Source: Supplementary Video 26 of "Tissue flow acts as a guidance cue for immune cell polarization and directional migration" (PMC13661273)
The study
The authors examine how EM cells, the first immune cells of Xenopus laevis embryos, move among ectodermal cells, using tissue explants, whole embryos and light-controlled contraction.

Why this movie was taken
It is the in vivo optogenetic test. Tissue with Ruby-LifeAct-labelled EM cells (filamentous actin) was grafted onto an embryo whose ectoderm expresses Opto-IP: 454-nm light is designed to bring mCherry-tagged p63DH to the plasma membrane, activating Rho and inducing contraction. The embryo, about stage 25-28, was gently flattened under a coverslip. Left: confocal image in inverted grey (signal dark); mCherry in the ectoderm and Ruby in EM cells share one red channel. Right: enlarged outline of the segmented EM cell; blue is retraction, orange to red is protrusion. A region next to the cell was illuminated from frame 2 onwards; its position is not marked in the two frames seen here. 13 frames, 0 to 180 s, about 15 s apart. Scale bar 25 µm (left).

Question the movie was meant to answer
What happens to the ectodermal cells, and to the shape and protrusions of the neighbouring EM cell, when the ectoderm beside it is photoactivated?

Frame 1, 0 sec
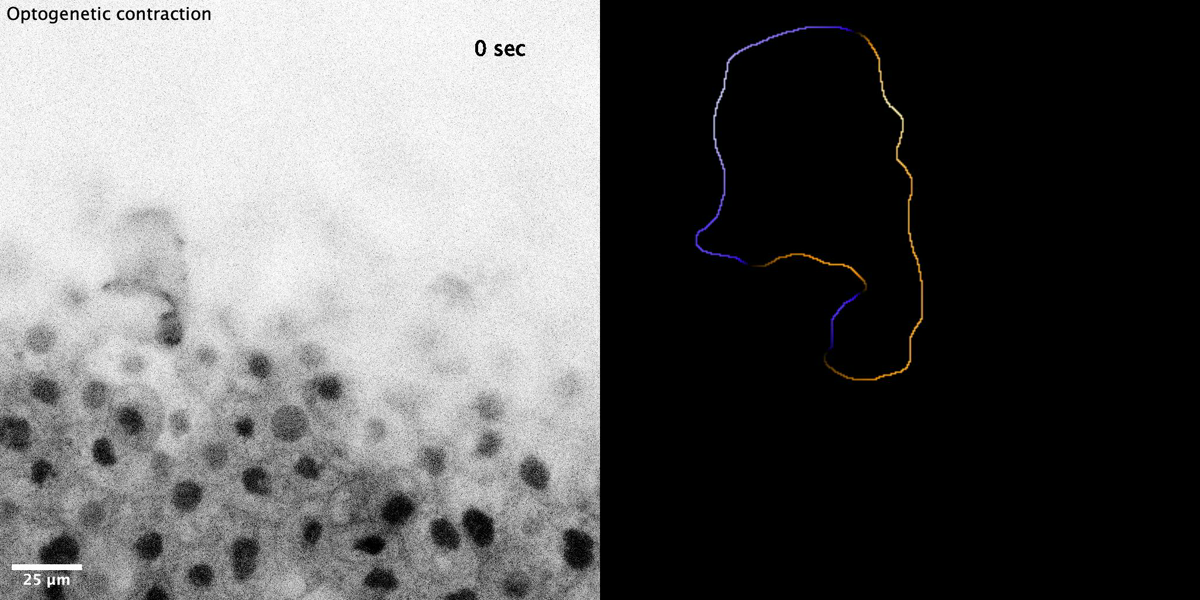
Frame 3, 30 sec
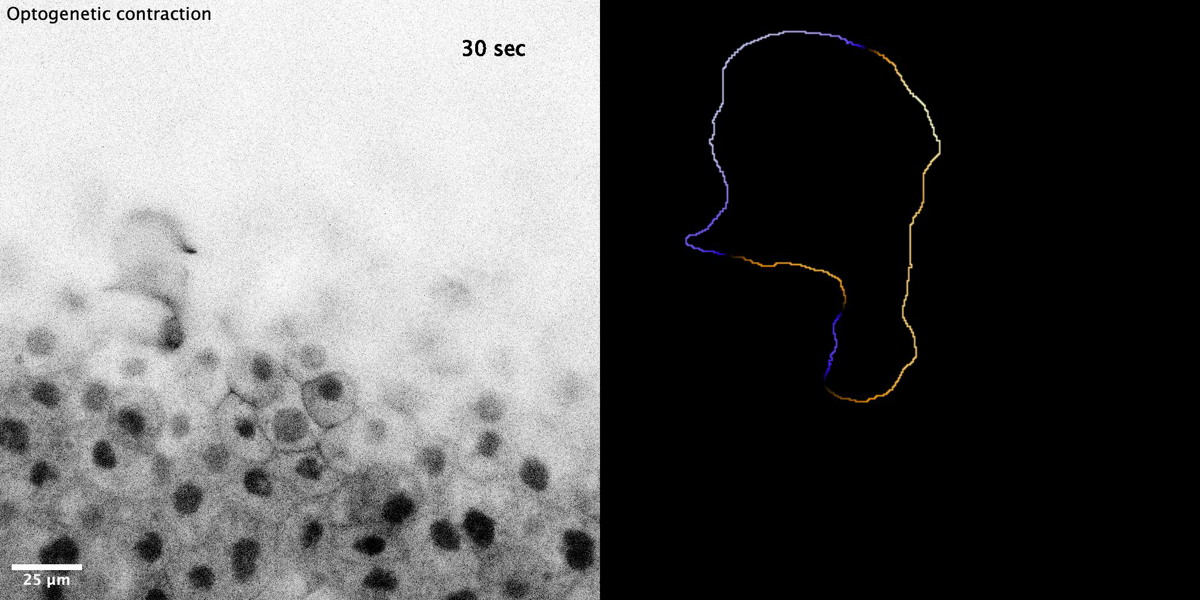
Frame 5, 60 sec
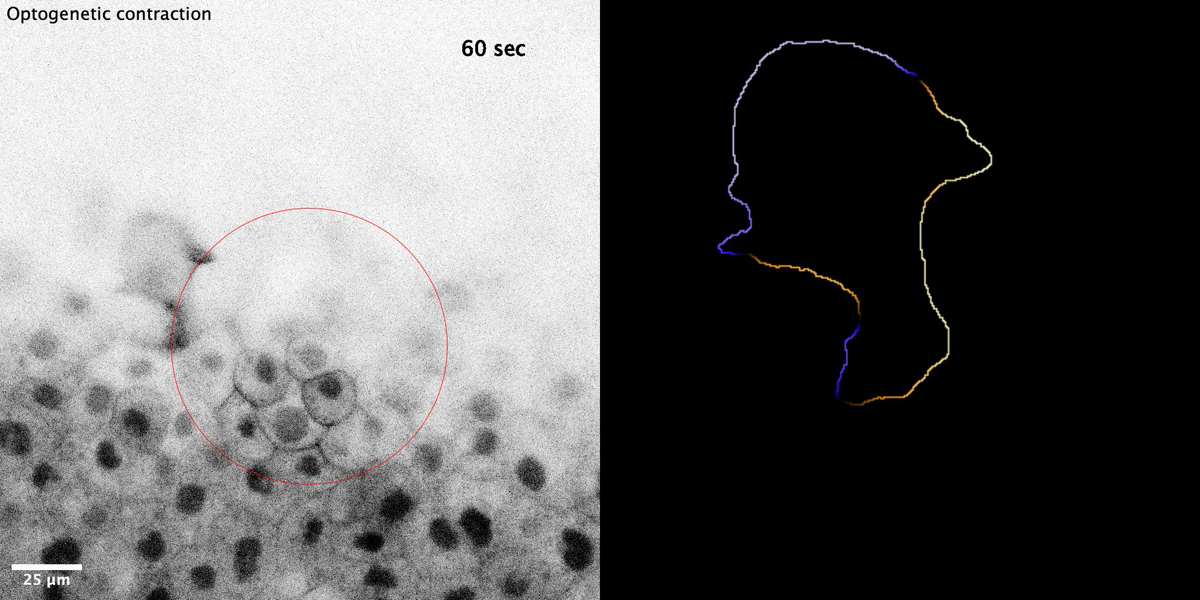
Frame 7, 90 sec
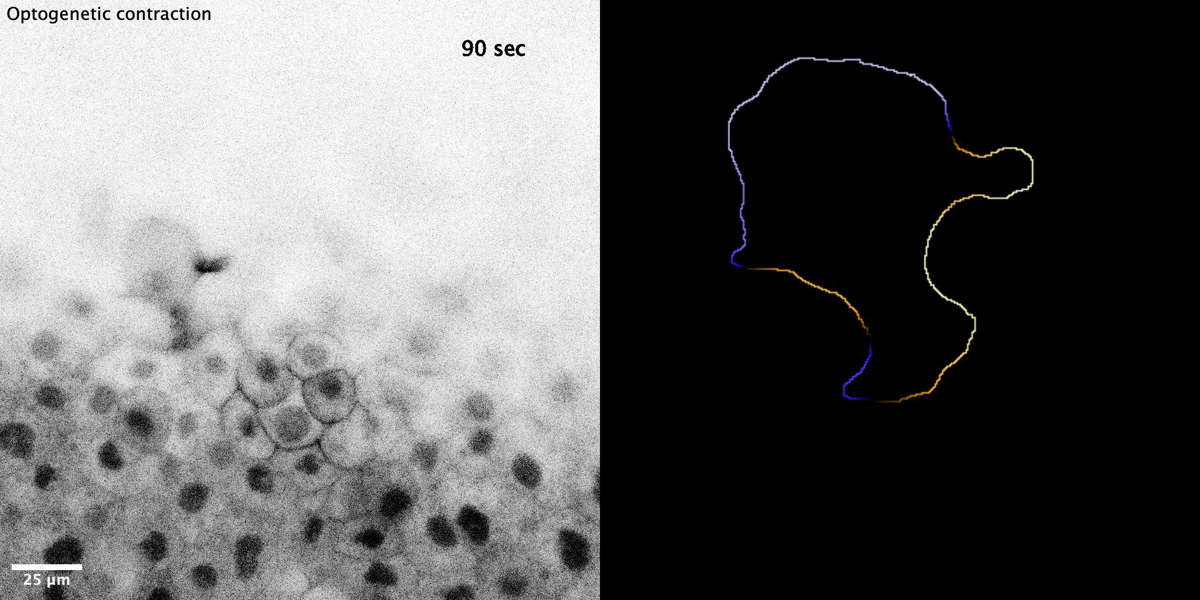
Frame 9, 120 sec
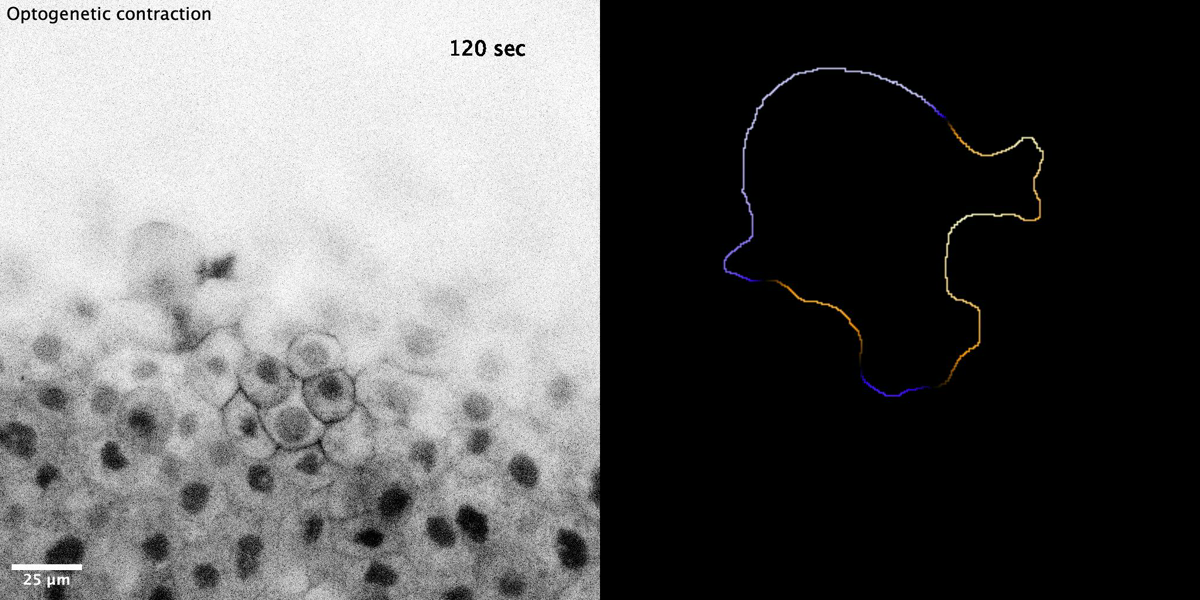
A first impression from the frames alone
The EM flank F-actin densifies within 15-30 s of light, before clear large-scale tissue convergence. Frames: a faint LifeAct spot at 0 s is only slightly stronger at 15 s, becomes a dense spike by 30 s and keeps growing. p63DH rings are only just appearing at 15-30 s, and flanking nuclei converge clearly only from about 45 s. Inference: if the EM cell responds to contraction, it would have to sense a very early, small change such as tension, contact loosening or fluid movement, rather than bulk tissue displacement. The alternatives are a protrusion already under way or a direct effect of light on the EM cell. The order of events bears directly on how a neighbour's contraction could be read by an immune cell.

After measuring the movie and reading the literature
Immune cell spike grows with tissue contraction onset
In one immune cell of a frog embryo, an actin spot already faintly visible before light grew into a spike within 15-30 seconds, but the neighbouring tissue was already measurably shrinking by 30 seconds, so the movie cannot show which came first.

What is untested comes first. This is one cell with one frame before light and 15 s sampling, so neither the cause of the spike nor its order against contraction can be settled. The article's figures could not be displayed.

What is seen: the embryonic myeloid cell in Video 26 grows an actin spike on the flank facing the light-activated ectoderm. A faint spot is already there before light, slightly brighter at 15 s, dense at 30 s, and then a broad protrusion. Background and the lower lobe are steady in those frames, so gain or bleaching does not explain it.

The claimed order is not resolved. From 58 tracked nuclei, drift-free strain of the 35 nearest is nil at 15 s but -1.3% at 30 s (CI -1.8 to -0.6) and -4% at 45 s. The tissue is already converging in the frame where the spike becomes dense. Scaled to their own maxima, membrane p63DH rises first, then the spot, then strain. The spot's lead over strain is 2-10 s, below the frame interval, and the z-interval in the Methods adds uncertainty. That lead does count against simple simultaneity, but the small 0-15 s rise behind it is matched by a spot at the top edge of the same cell, away from the light, late in the movie. The 15-30 s jump exceeds any one-frame rise in the one control cell, by which time strain has begun.

Three explant movies sampled each second show tissue motion 7-10 s after light. In Video 25 the one target cell reverses only about 100 s after light. In Video 24 the cell edge does not lead the tissue. In Video 23 it does, at frame 22, but that cell was already advancing that way before light. None of these gives an actin onset.

Direct light is unlikely: the drawn circle starts about 10 um from the spot, the lobe touching it does not brighten appreciably, and the lit control cell makes no spike.

The paper already reports this protrusion with controls (n=6 against 4) and calls it induced. Its text, as read, does not mention the seed before light or the seconds-scale order. My judgement is that a pre-existing spot grew as contraction began, whether in response or by coincidence; a pre-strain sensing step remains possible (about 0.12). A longer pre-light baseline at 1-2 s sampling would decide it.

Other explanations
1. Protrusion already under way, light irrelevant to its onset (about 0.35, counted above). For: spot at 0 s; a similar spot appears at the top edge at 165-180 s, away from light; Video 23's cell was moving toward the site before light. Against: 15-30 s growth is faster than any one-frame rise in the one control cell; the paper reports no change in n=4 controls against n=6 activated cells.
2. True response to tension or contact change before detectable strain (about 0.12). For: 2-10 s interpolated lead; Video 23 early edge growth. Against: lead below the frame interval; detection limits differ between a bright spot and a strain fit; the 15 s spot change matches the cell's own fluctuation; Video 24 shows no lead.
3. Focus or z shift revealing an existing structure (about 0.08 as the full cause). For: about 1 px/frame vertical drift in frames 1-3. Against: the spot keeps growing and moving for minutes while the lower lobe stays steady early on.
4. Direct light effect on the EM cell (about 0.05). For: the lower lobe touches the circle, and light may scatter. Against: the spot starts 10 um outside the circle, the lower lobe does not brighten appreciably (118-124), and the one lit control cell makes no spike.

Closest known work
PMC13661273 (source, opened) is nearest: same cell, same protrusion, same causal claim. Left as new: only the visible seed before light and the measured overlap of spot and strain onsets in this one cell.
PMC6478854 (opened, passages): macrophages migrate toward contracting fibroblasts or actuated needles and are proposed to sense the velocity of local substrate displacement; same idea that a moving deformation is the cue, but in collagen, with no seconds-scale actin lag in the passages read.
PMC12113259 (abstract only): optogenetic RhoA GEF recruitment can give protrusion in the activated cell itself; here the responder is a neighbour not meant to express it. PMC4900667 (abstract only): membrane tension limits actin assembly in neutrophils; only a general tension-actin link.

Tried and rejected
A rim-intensity kymograph of the Video 25 EM cell gave no clean actin onset; only the centroid reversal near frame 115 was usable. Normalised local actin rises in Video 25 are large (0.2-1.1 per 15 s, before light too) but dominated by cell movement, so not used as a null rate. An early fixed-box spot maximum was contaminated by the lower lobe and replaced by a local peak. Drift-referenced convergence was replaced by an affine fit. In Videos 23 and 24 the flow centre was inferred from tissue motion, as no light region is marked; pre-light area was compared backwards in time, so it is only a rough baseline. Video 22 was not opened.

